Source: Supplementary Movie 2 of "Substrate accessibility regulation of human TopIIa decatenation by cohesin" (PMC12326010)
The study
The authors use four optical traps and confocal fluorescence to hold two DNA molecules wrapped around each other, and test how pulling force, DNA geometry, ATP and other proteins affect TOP2α, an enzyme that can cut DNA and pass another strand through. There are no cells; all parts are purified.

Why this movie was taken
It is part of the basic description of the assay. Two 48.5 kb lambda DNAs are each tethered between a pair of polystyrene beads, crossed into a braid, held at about 5 pN, and moved into a channel with protein. The card for Example 1 reads 2 nM A555 TOP2α, 0.1 nM YOYO, 1 mM ATP. YOYO (blue excitation) stains DNA; Alexa Fluor 555 (green excitation) marks TOP2α, though not every enzyme carries dye. Display colours are not stated. Later examples may use other conditions. Frames are confocal scans, so part of a scan can be blank. Yellow clock, probably min:s. In the paper, pixels are 100 nm; no scale is given for the movie.

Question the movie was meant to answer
Where is labelled TOP2α seen, and does the arrangement of the two DNAs change over time?

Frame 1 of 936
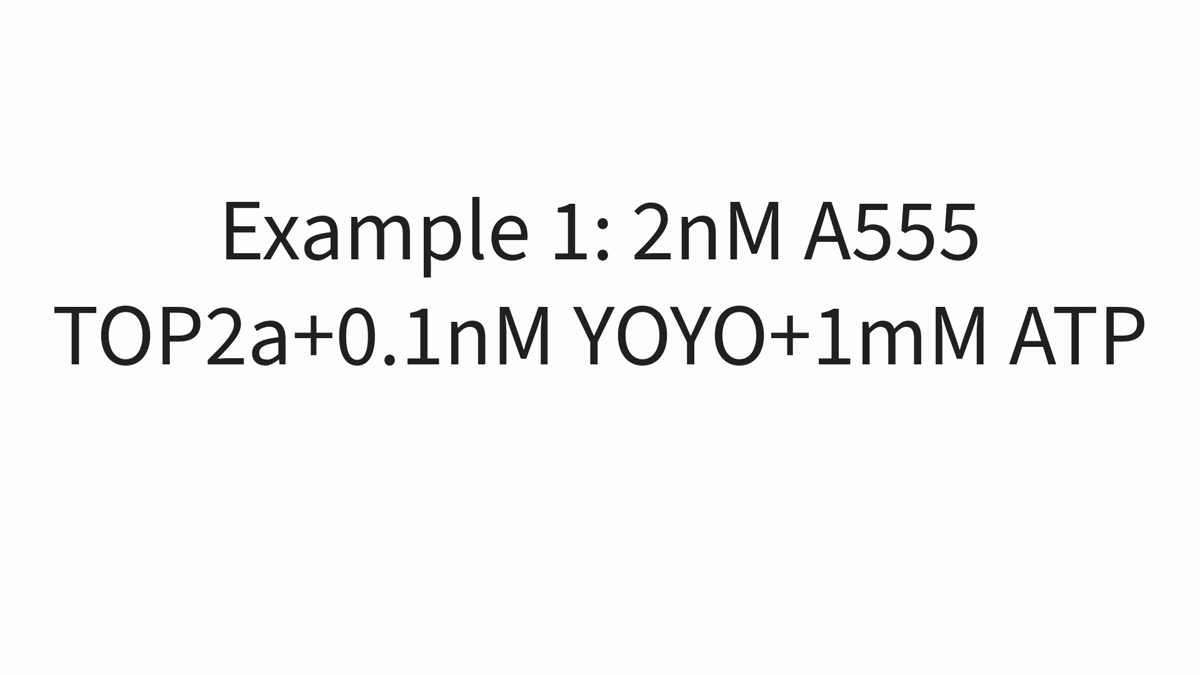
Two purified 48.5 kb lambda DNAs, each tethered between a pair of trapped beads, are wrapped around each other so that neither can leave the braid while both stay intact and anchored. Human TOP2α, a homodimer, can remove such links. From other work, it binds one duplex (the gate segment), cuts both strands through a covalent tyrosine linkage, captures a second duplex when ATP closes its N-terminal clamp, passes that duplex through the break and reseals it. Each cycle changes the crossings between the two DNAs by two; in dividing cells this is how sister chromatids are disentangled. A braid crossing juxtaposes two duplexes, so it is a plausible preferred site, but TOP2α can also bind single duplex DNA, and the experiment can test which it does under about 5 pN of tension.

No molecules are visible yet: the opening card only states the conditions, 2 nM A555-labelled TOP2α, 0.1 nM YOYO and 1 mM ATP. With ATP supplied, full strand-passage cycles should be possible, so the braid could be unlinked rather than merely bound. YOYO will report the DNA paths and A555 the labelled enzyme; undyed enzyme could act unseen, so a crossing without A555 signal need not be enzyme-free.

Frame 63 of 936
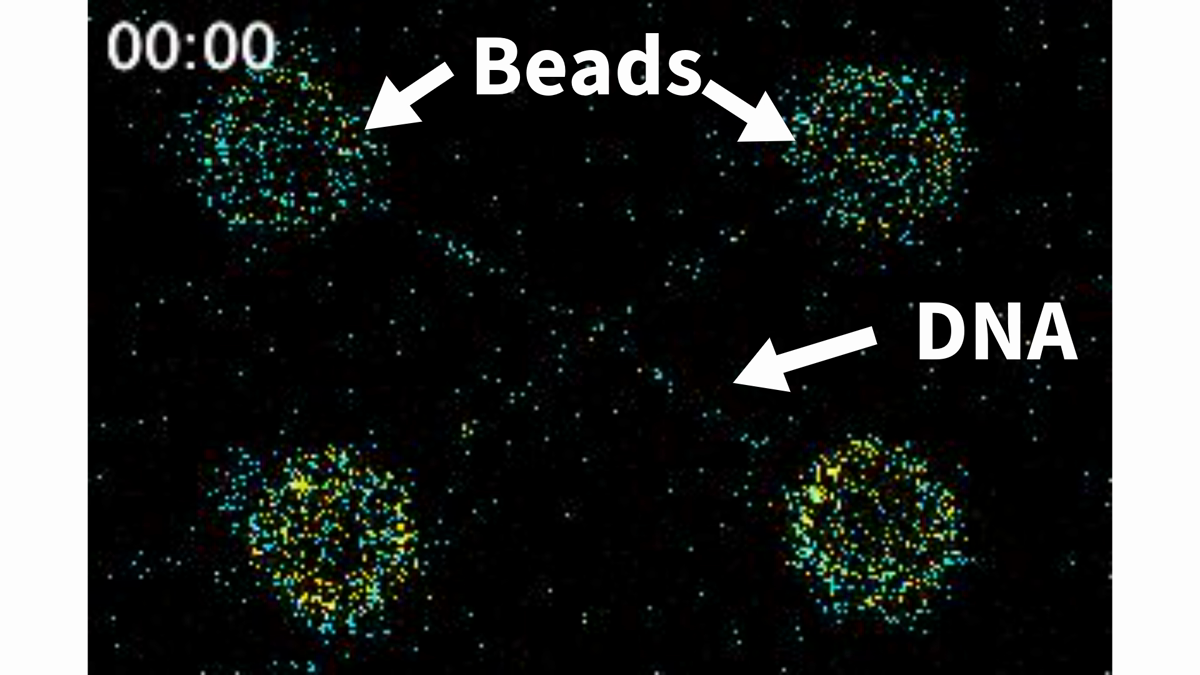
The two DNAs meet midway between the four beads, with faint arms converging from the bead corners into an X, so at clock zero they are still together. Tension, about 5 pN by design, pulls the slack out of each arm and presses the duplexes together at the junction, offering TOP2α two duplexes at once. The scan cannot resolve individual crossings, so the X alone does not give their number or prove a link.

The DNA signal is broken and weak, probably because 0.1 nM YOYO, a bis-intercalator, has loaded only sparsely. Such light staining should limit the lengthening and unwinding that intercalation causes, keeping the substrate closer to native DNA.

No distinct TOP2α focus stands out at the junction or along the arms. Enzyme may not yet have bound, or may be undyed or too dim here. The beads' strong signal could be autofluorescence or adsorbed dye and protein, so it says nothing about DNA binding.

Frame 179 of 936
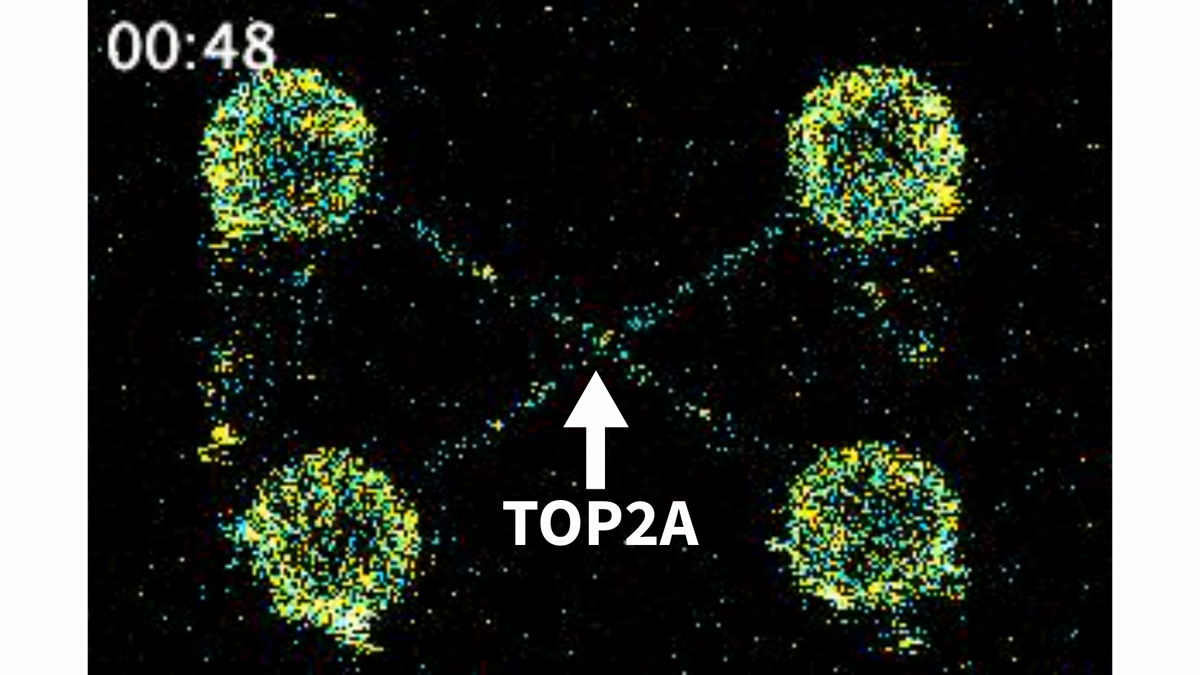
The braid now appears to be taking up TOP2α. A small A555-rich focus sits at the junction of the two DNAs at 00:48, where the authors mark the enzyme, but a stronger spot lies part-way along the arm toward the upper left bead and fainter ones on other arms. TOP2α therefore seems to bind single duplexes as readily as the crossing, although each spot is only a few pixels in one scan and may not last.

The arms became more continuous from about 00:36, probably because the DNA had entered the channel and was loading more YOYO. From about 00:30, fuzzy trails also extended from the beads, and some later carried A555 signal. These are probably surplus DNAs held at one end and drawn out by flow, collecting enzyme, though aggregates are possible.

The X persists with its junction nearly in place, so the DNAs have not come apart. ATP could be driving strand passage, but if the braid has more than one wrap, removal of only some crossings might not show here; binding alone does not demonstrate catalysis.

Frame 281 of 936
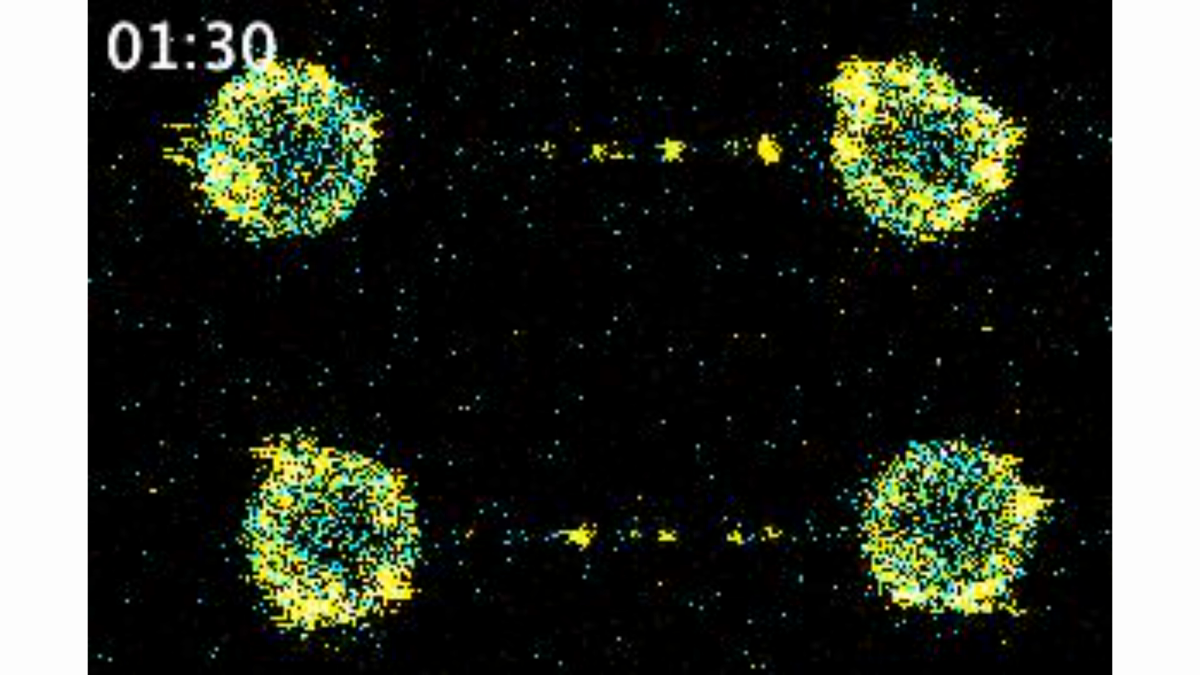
TOP2α has almost certainly unlinked the braid. Between 00:54 and 01:00 the X gives way to two separate, parallel DNAs, each spanning its own pair of beads. A broken DNA should recoil to its beads, but both still bridge theirs, which fits one duplex being passed through a transient break that was then resealed. The change takes no more than one 6 s interval here, too short to count cycles; a single passage would suffice if just two crossings remained. No clear A555 focus marks the junction at 00:54, so these scans do not show which enzyme acted.

Unlinking frees the length that each DNA spent detouring to the junction. The right-hand beads later sit farther out, probably moved to retake that slack.

A555 foci then build up on both single duplexes, so TOP2α needs no crossing to bind. A bright one near the upper right bead keeps roughly its place from 00:54, suggesting stable binding, perhaps by several enzymes.

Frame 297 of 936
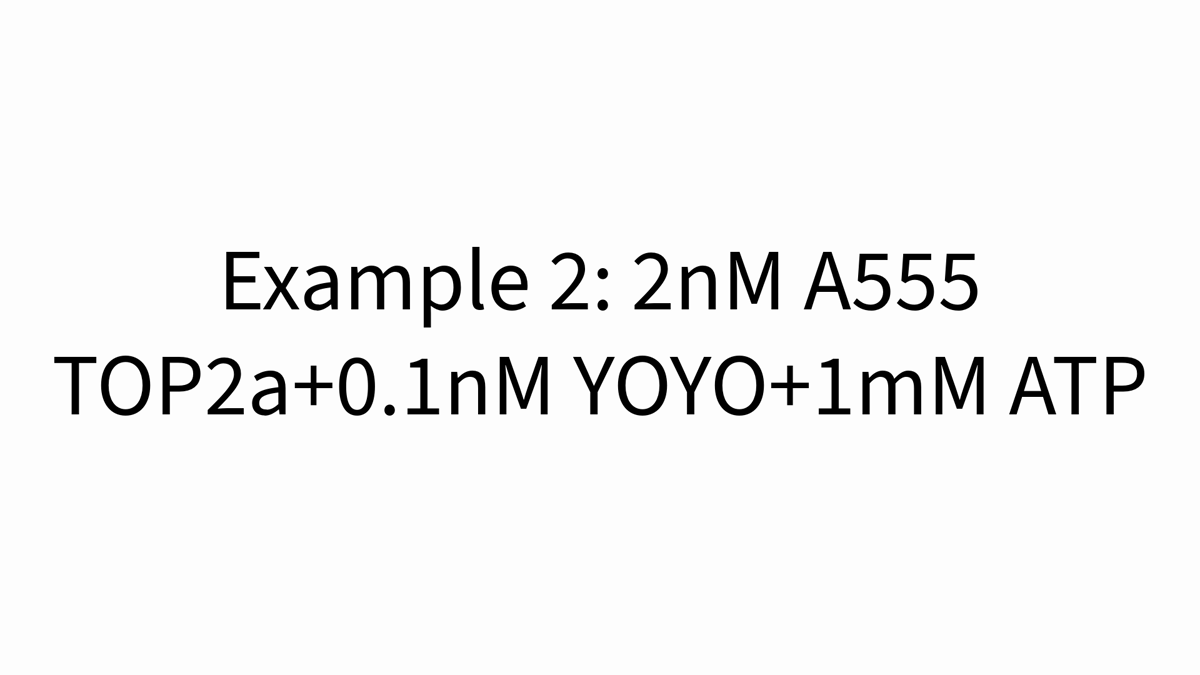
No molecules are in view: a card opens Example 2 with the same stated mix as Example 1, 2 nM A555-labelled TOP2α, 0.1 nM YOYO and 1 mM ATP. This makes it a repeat on what is presumably a fresh pair of DNAs, not a test of ATP dependence. TOP2α binding and strand passage are chance events, so even under identical conditions the delay before unlinking and the positions of the foci should vary. The starting number of crossings could differ too.

Example 1 ended, at 01:30, with TOP2α still on both separated DNAs as several foci each. With the DNAs apart, those enzymes have no crossing between the two molecules left to resolve, and tension makes crossings within one straight duplex unlikely. Their presence therefore reports binding, not continuing unlinking. Example 2 can show whether A555 signal at the junction precedes separation, which Example 1 left unclear.

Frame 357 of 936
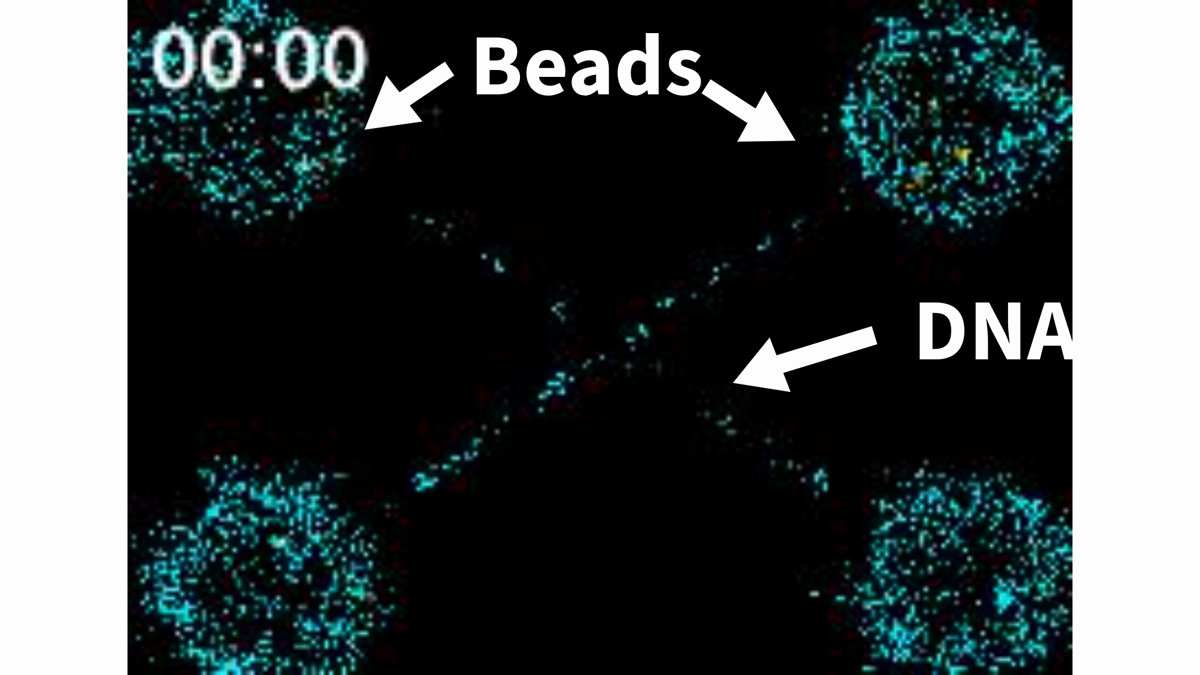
A new pair of DNAs is held together midway between the beads, so at clock zero in Example 2 TOP2α again has two duplexes pressed close at one junction. Four nearly straight arms form an X, as expected for DNA under tension. The X alone does not give the number of crossings or prove a link; separation into two intact DNAs would be stronger evidence.

YOYO signal is again sparse and uneven. The arms toward the lower left and upper right beads are better marked than the other two, probably because few dyes have bound or those arms lie nearer the focal plane. The gaps are therefore unlikely to be breaks, since a cut arm should recoil.

TOP2α forms no clear A555 focus on the DNA. The few A555-like pixels on the upper right bead do not report DNA binding. This gives a nearly enzyme-free visible baseline, although undyed TOP2α could be present.

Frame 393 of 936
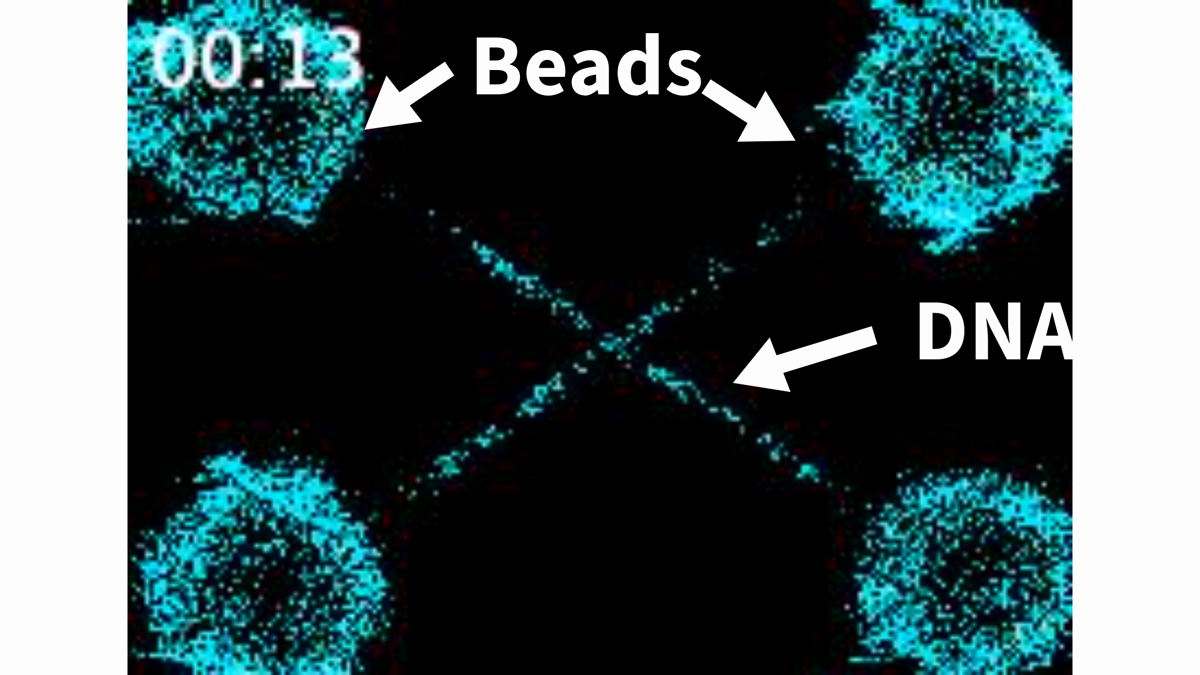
The DNAs are loading YOYO while their braid stays intact. Over 13 s, the two arms that were barely marked at clock zero, toward the upper left and lower right beads, fill in, with several times more signal, so their gaps were sparse staining rather than breaks. YOYO brightens strongly only once it intercalates, so this gradual gain probably means that the DNA is in or entering the dye-containing channel.

Signal over the beads also nearly doubles, most visibly around their rims, with short tufts on some. This probably comes from surplus DNA on the bead surfaces taking up dye, though adsorbed YOYO is possible. A constant autofluorescence, suggested earlier for Example 1, would not explain this rise.

TOP2α still forms no clear A555 focus at the junction or on the arms, and the X keeps its place. At 2 nM, enzyme arrival may simply be slow; undyed enzyme could be bound, and partial removal of crossings could go unnoticed.

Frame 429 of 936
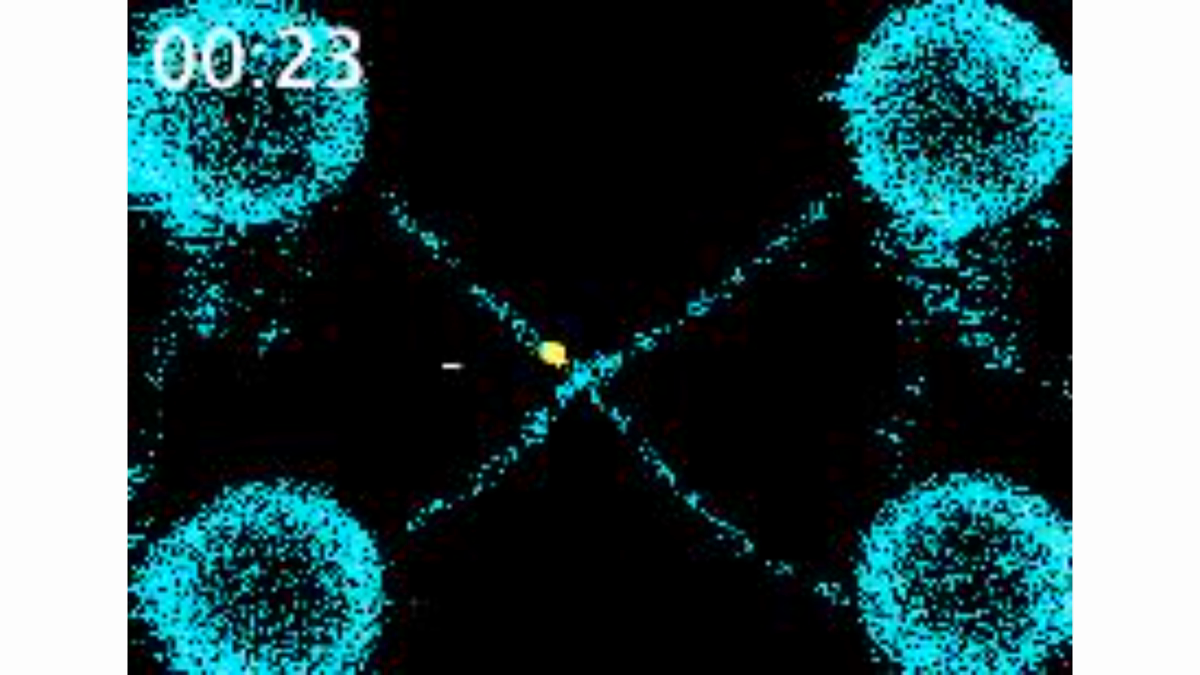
TOP2α has now visibly bound the DNA while the two molecules remain joined. Between 00:20 and 00:23, a compact, bright A555 focus appears on the arm toward the upper left bead, near the junction but slightly off it. It is therefore probably on a single duplex rather than clamped across the crossing, though a short braid or DNA motion during the scan makes this uncertain. One dimer carrying dye or a small cluster could give this signal, and a single scan cannot show whether it stays, slides or lets go.

The solution is probably now flowing past the DNA. Diffuse YOYO-stained trails extend from the upper beads toward the lower ones, supporting the idea that the earlier tufts were surplus DNA. The junction is displaced the same way and the arm toward the lower right bead bows, as drag would do, while the lower left arm stays nearly straight, so tension may briefly differ between arms. The persisting X means that any strand passage has not yet freed the pair.

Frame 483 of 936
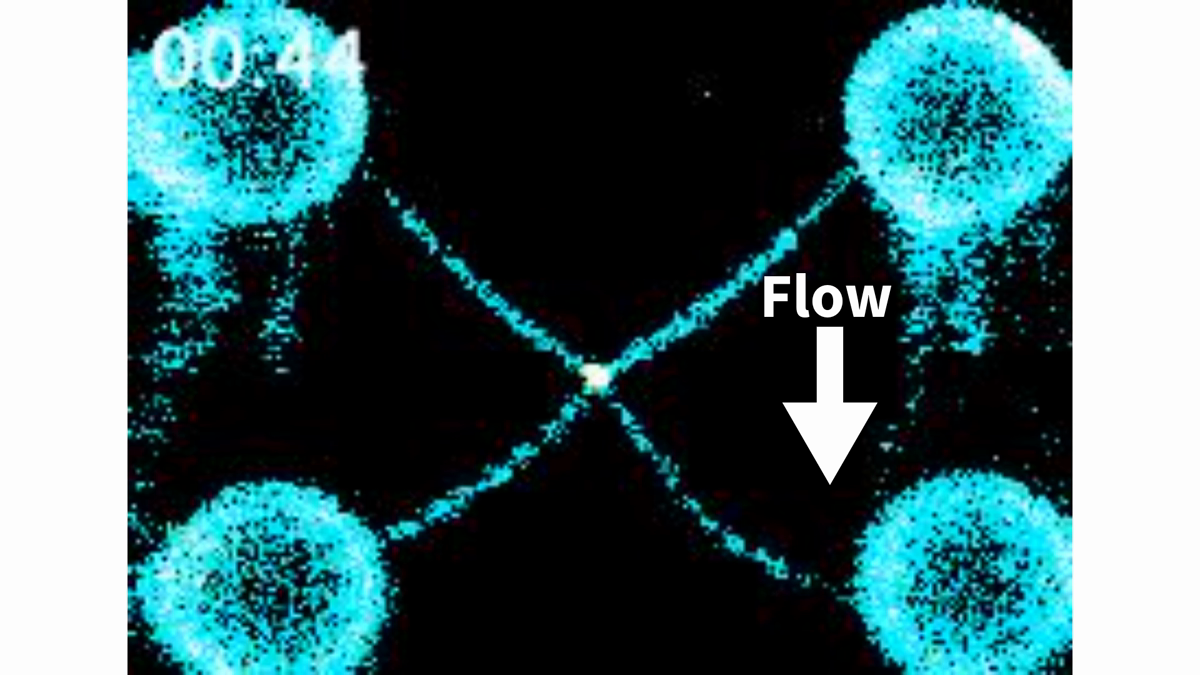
TOP2α now sits at the DNA crossing itself and stays there. From 00:27 to 00:44 an A555 focus occupies the junction in each scan, the clearest sign so far of stable binding where two duplexes meet. Its approach from the slightly off-centre spot at 00:23 could reflect sliding, movement of the crossing to the enzyme, or a second enzyme. Motion during that scan could also have produced the offset, so my reading of single-duplex binding is less secure.

Flow seems to pause, as the arms straighten and the bead trails vanish, then resumes from about 00:37, in the marked direction. The junction and its focus are displaced together, so TOP2α holds on under mild drag.

The X persists for 17 s with ATP and enzyme in place. In braids of about 30 turns, human TOP2α passed strands at about one per second, in bursts lasting some 8 s (PMC3322154). The study's assembly movie winds one DNA around the other only once; if this braid was made the same way, a single passage would free it. The enzyme is then more likely waiting for a productive encounter, or inactive, than working through many crossings; occupancy alone cannot settle this. Brighter YOYO on the arms suggests continued dye loading.

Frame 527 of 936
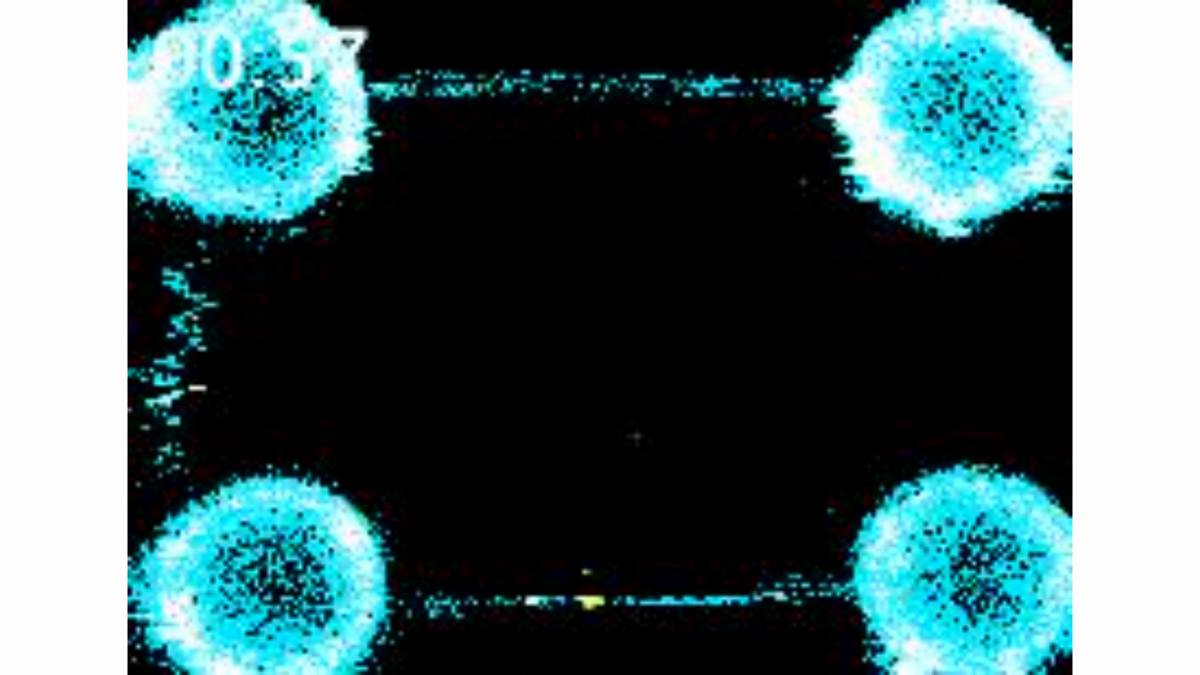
TOP2α has unlinked the second braid, this time with a labelled enzyme at the crossing beforehand. The A555 focus is still at the junction at 00:47, after about 20 s there. By 00:51 the upper DNA bridges its own beads as a smooth bow, so the final release fits within one 3 s scan interval. Most of the dwell was therefore waiting or unresolved earlier passages.

The lower DNA is missing at 00:51 but straight between its beads at 00:54, so it was probably slack and swept downstream out of view rather than cut. Flow apparently stopped during the 00:54 scan, letting each DNA retract toward a straight path; the upper one follows by 00:57. Transient cleavage and resealing explain two intact, separated DNAs.

A bright A555 focus remains mid-way along the lower DNA, close to where the junction lay. If it is the same enzyme, the lower DNA was probably its gate segment and the upper one was passed through, though rebinding is possible. A fainter spot lies beside it.

